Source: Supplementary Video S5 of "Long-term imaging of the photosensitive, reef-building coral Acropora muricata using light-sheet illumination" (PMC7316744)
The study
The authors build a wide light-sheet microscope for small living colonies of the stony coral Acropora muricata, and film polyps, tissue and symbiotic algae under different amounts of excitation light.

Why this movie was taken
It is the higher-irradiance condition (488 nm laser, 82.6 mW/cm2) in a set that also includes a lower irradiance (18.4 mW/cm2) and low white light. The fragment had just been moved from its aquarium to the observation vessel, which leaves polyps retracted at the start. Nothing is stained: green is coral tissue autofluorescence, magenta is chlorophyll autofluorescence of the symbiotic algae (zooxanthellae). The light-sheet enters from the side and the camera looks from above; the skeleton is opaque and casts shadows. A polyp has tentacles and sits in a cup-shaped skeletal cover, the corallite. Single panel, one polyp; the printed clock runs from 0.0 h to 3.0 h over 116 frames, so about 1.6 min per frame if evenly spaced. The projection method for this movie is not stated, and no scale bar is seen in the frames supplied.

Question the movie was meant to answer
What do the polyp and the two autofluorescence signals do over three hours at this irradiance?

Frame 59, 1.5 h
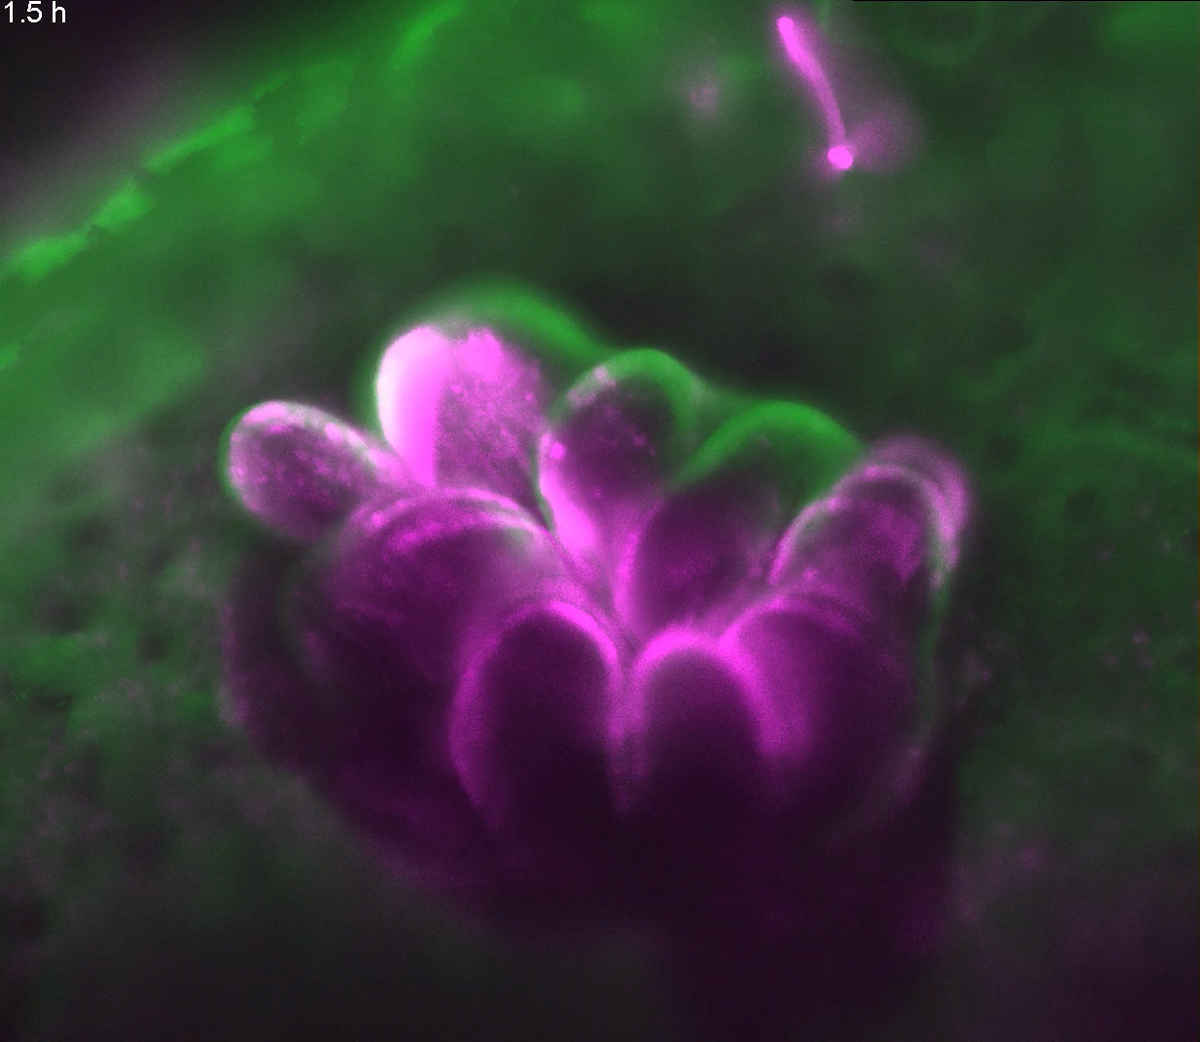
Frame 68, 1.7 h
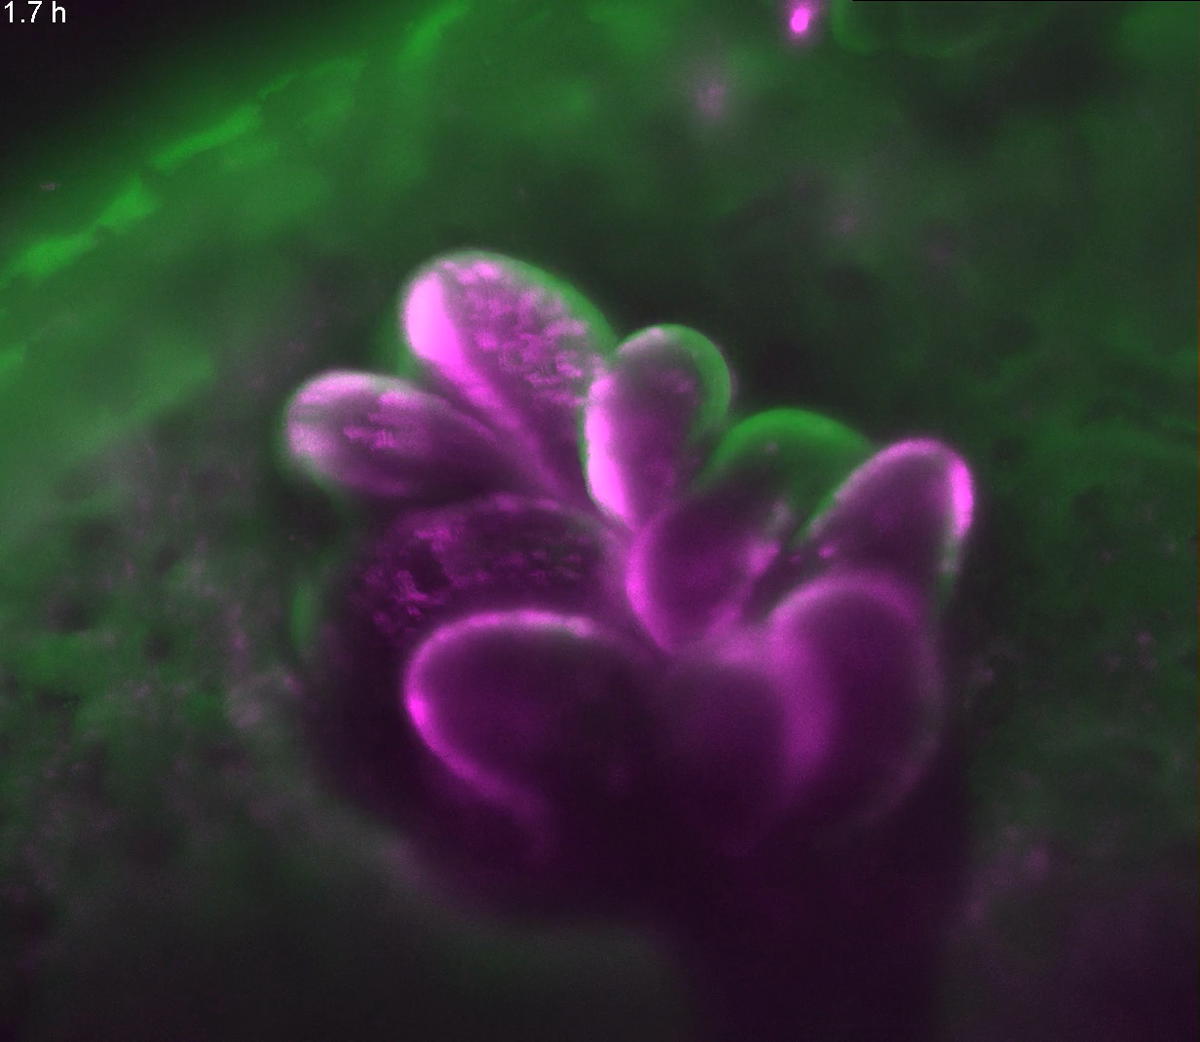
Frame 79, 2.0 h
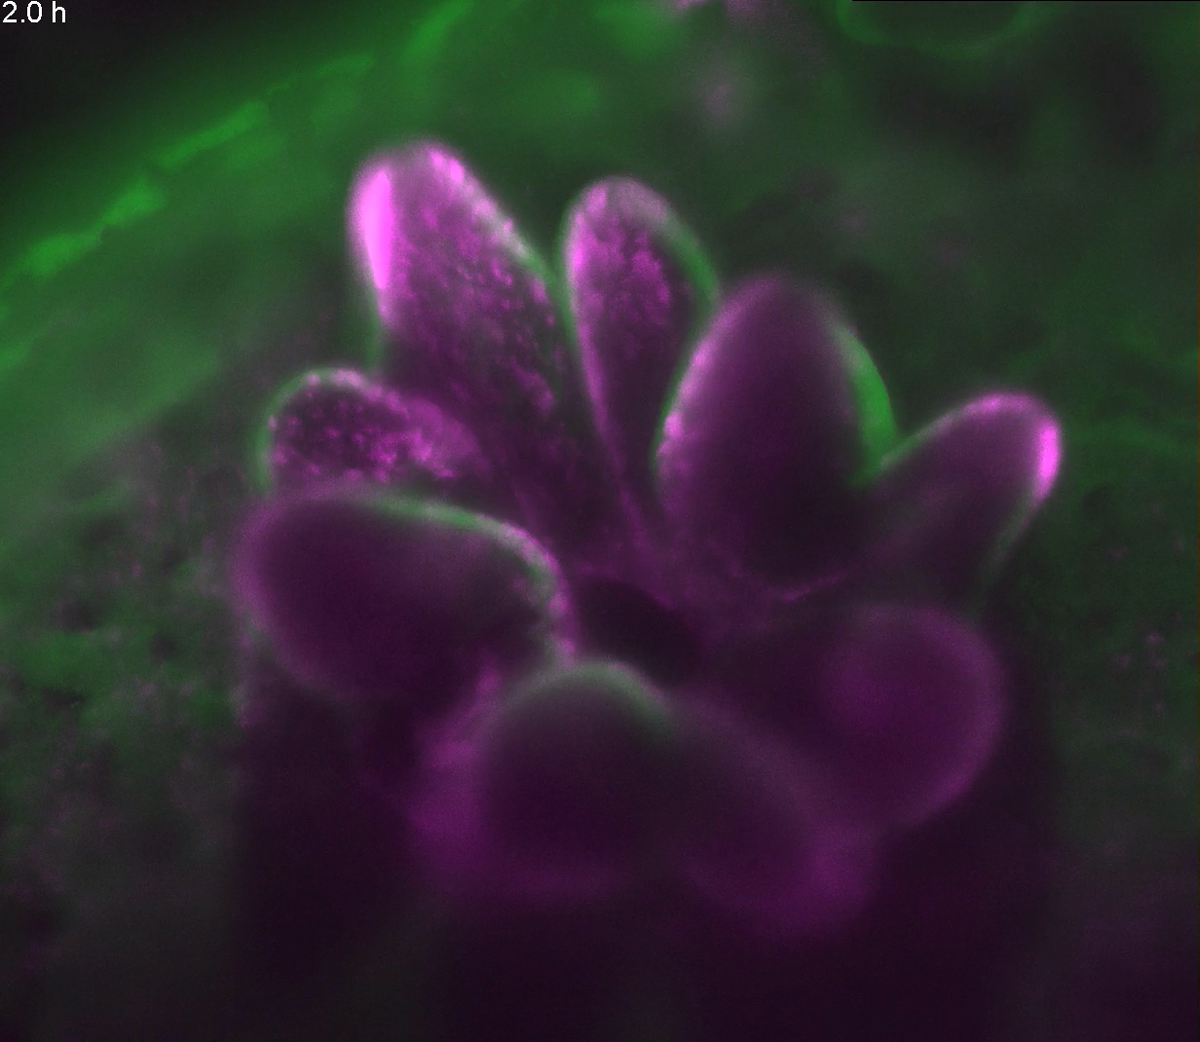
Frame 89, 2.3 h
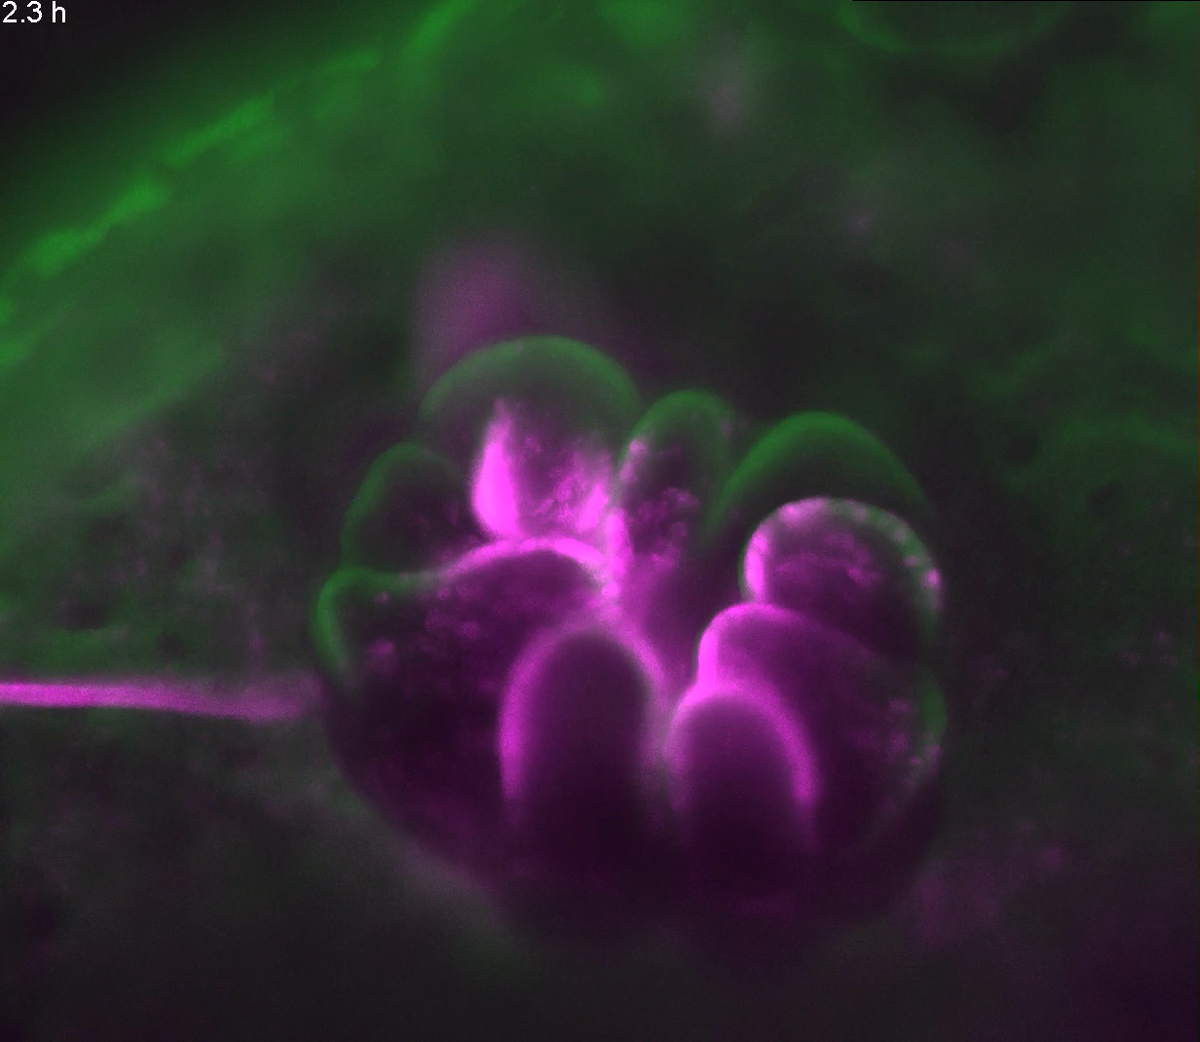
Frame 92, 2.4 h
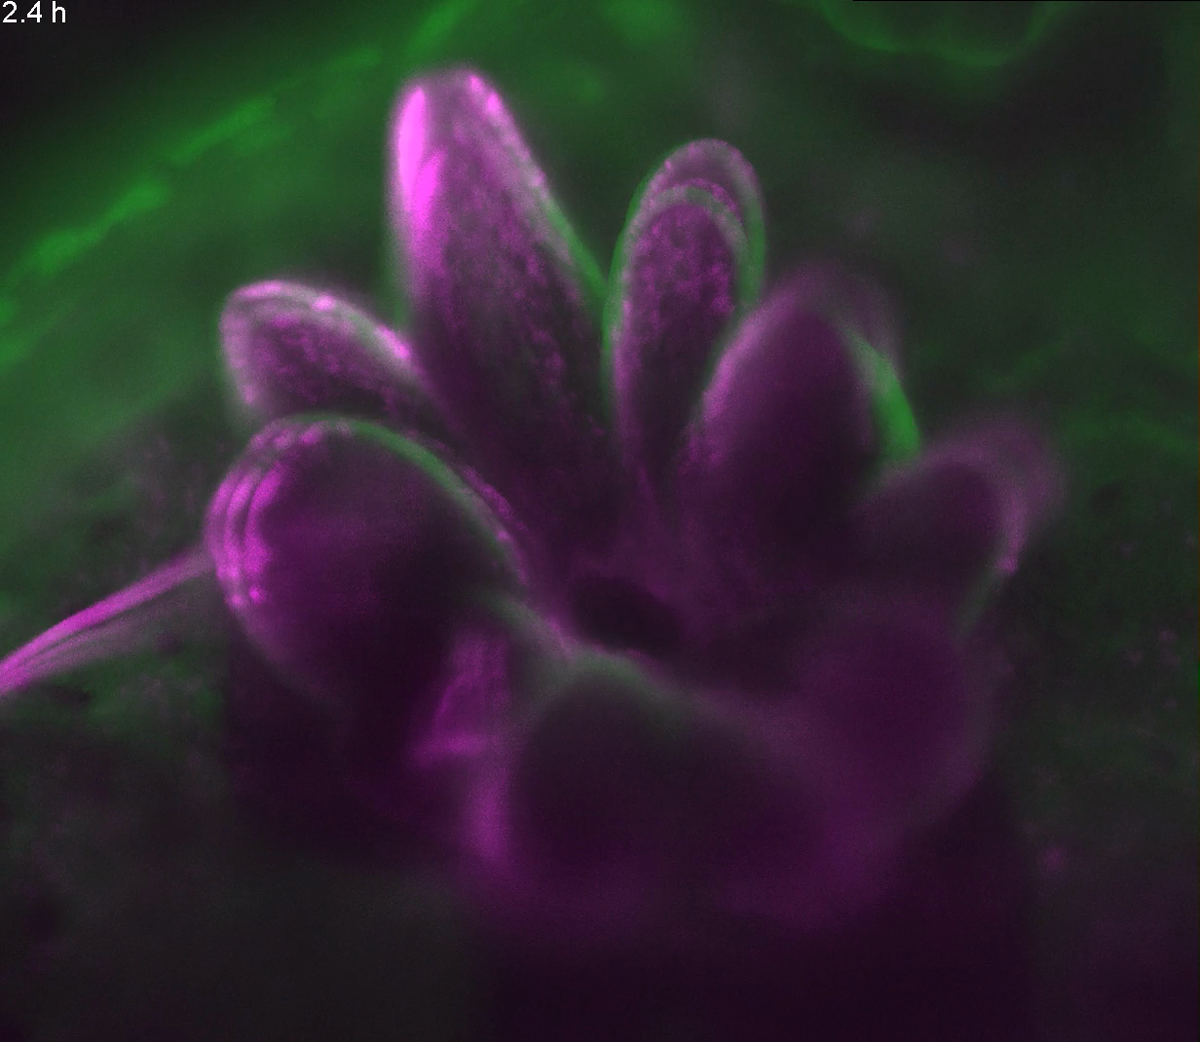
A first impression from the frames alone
Two neighbouring tentacles appear to lengthen in turn, one long while the other is short. Seen: in the sampled frames from about 1.5 to 2.0 h the pair looks reciprocal. The rear tentacle is long while the rear-left one is short at frames 66, 73 and 79. The rear is shorter while the rear-left is drawn out at frames 63, 68 and 76. At frame 83 both are long and the pattern is gone. The notes treat these as separate solo movements. Inference: the two may exchange gut fluid through a shared space at their bases, so squeezing one fills the other, or nerves may inhibit one while the other contracts. The few sampled frames, bending out of plane, and one tentacle hiding the other could also give this impression.

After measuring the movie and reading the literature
Two neighbouring coral tentacles show no steady alternation
In this one coral polyp, two neighbouring tentacles were in opposite states (one long, one short) in only 6 of 25 frames, so they do not steadily take turns; each now and then shortens on its own, and a weak link at those moments cannot be ruled out.

Two tests matter and could not be run or partly went against me. Whether fluid passes between the tentacles needs 3D volumes; only a projection exists. And when the rear tentacle dropped sharply within the window, its rear-left neighbour lengthened at 4 of 4 events, by 16-49 px (p=0.064). That is suggestive, but the neighbour rises in 72% of steps anyway, was itself recovering in two of the events, and the converse fails: the rear tentacle rose at 2 of 4 of the neighbour's drops. A fifth rear-only drop, at 97, left it unchanged.

The claim was broader: that the pair lengthens in turn from about 1.5 to 2.0 h. I viewed every frame and marked both tips on gridded sheets. Striking frames are real. At 73 the rear tentacle stands tall while its neighbour is curled low; one stack later the rear one has collapsed. At 79 the neighbour is again a short blob, and 62 shows the reverse.

They do not form a steady alternation: 6 of 25 frames are reciprocal, 9 have both long and 10 both short. Detrended lengths correlate at +0.15, changes at -0.13 with an interval spanning zero, and allowing for time and two other tentacles gives 0.00. An automated edge agrees. Some quoted frames were misread: at 68 the neighbour is short, and at 76 both are fairly long.

The marks do recover joint contractions before the window (r=+0.85). A true correlation of -0.6 would have been detected 97% of the time, but -0.4 only 63%, and small superimposed swings would be missed. A 'neighbour first, rear next' lag comes from one event and is p=0.18 after correction.

Seen: irregular solo drops (five rear-only, six rear-left-only in frames 37-99) and five frames of shared shortening. Untested: cause. Local muscle contraction is my inference, and bending toward the camera cannot be told from shortening. All this concerns one pair in one polyp.

In Video S6 both measured neighbouring pairs correlate positively; Video S3 tracking was too poor to count. The paper measures only whole-polyp expansion. The nearest other paper opened shows isolated coral tentacles contracting under a neuropeptide, without neighbour timing. Nothing established is left as new; the alternation is best treated as an impression from sparse sampling.

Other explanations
1. Gut-fluid exchange: its decisive test, 3D volume lost by one against volume gained by the other, cannot be run on a projection. For: B rises at 4/4 A drops. Against: A rises at only 2/4 B drops, +1 px in B at 97, r about 0 overall. About 8%.
2. Reciprocal nervous inhibition: needs recordings, not possible here; the same lengths count for and against. About 2%.
3. Sequential contraction, B then A: rests on one event (73 then 74); p=0.18 after lag correction, 0.05 left when that event is removed. About 5%.
4. Foreshortening and occlusion: likely contributor. At 73 B is curled low beside A; at 79 and 88 it is a short blob. Bending and shortening cannot be separated.
5. Motion during the stack: doubled outlines in some frames (53, 59, 92) add error.
6. Bleaching or display scaling: green falls steadily; should not create alternation (inference).

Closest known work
PMC7316744 (source, opened in passages): nearest; same polyp, whole-polyp area only. PMC7287070 (opened in passages): isolated Euphyllia ancora tentacles contract within 30 s of GLWamide peptide, so a single coral tentacle can contract by itself; different species, drug-induced, no neighbour timing. PMC12377810 (opened in passages): flow around pulsating corals; the passages treat the polyp as axisymmetric and liken its pulsation to synchronous beating, the opposite of alternation. PMC3882753 (abstract opening only): Hydra nerve coupling of body contractions. Five searches showed no report of alternating neighbouring tentacles in a stony coral. Nothing established is left as new.

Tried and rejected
Length correlation (raw, detrended, differenced) in several windows; lags to three frames with permutation; partial correlation; the reader's sampled frames; event-triggered change in both directions with threshold sweeps (A drops p=0.058-0.104 across thresholds; B drops p=0.21-0.40). A's swing angle against B's length changes sign between windows (change r=-0.45, +0.40, -0.75). The automated right-hand sector R correlates negatively with A, B and C in detrended length (-0.32, -0.35, -0.62 at 59-83), so negative values exist for a distant sector; it was not checked by hand and is not relied on. Automated edges are missing or wrong at some late frames. One script failed on missing values and was rerun.

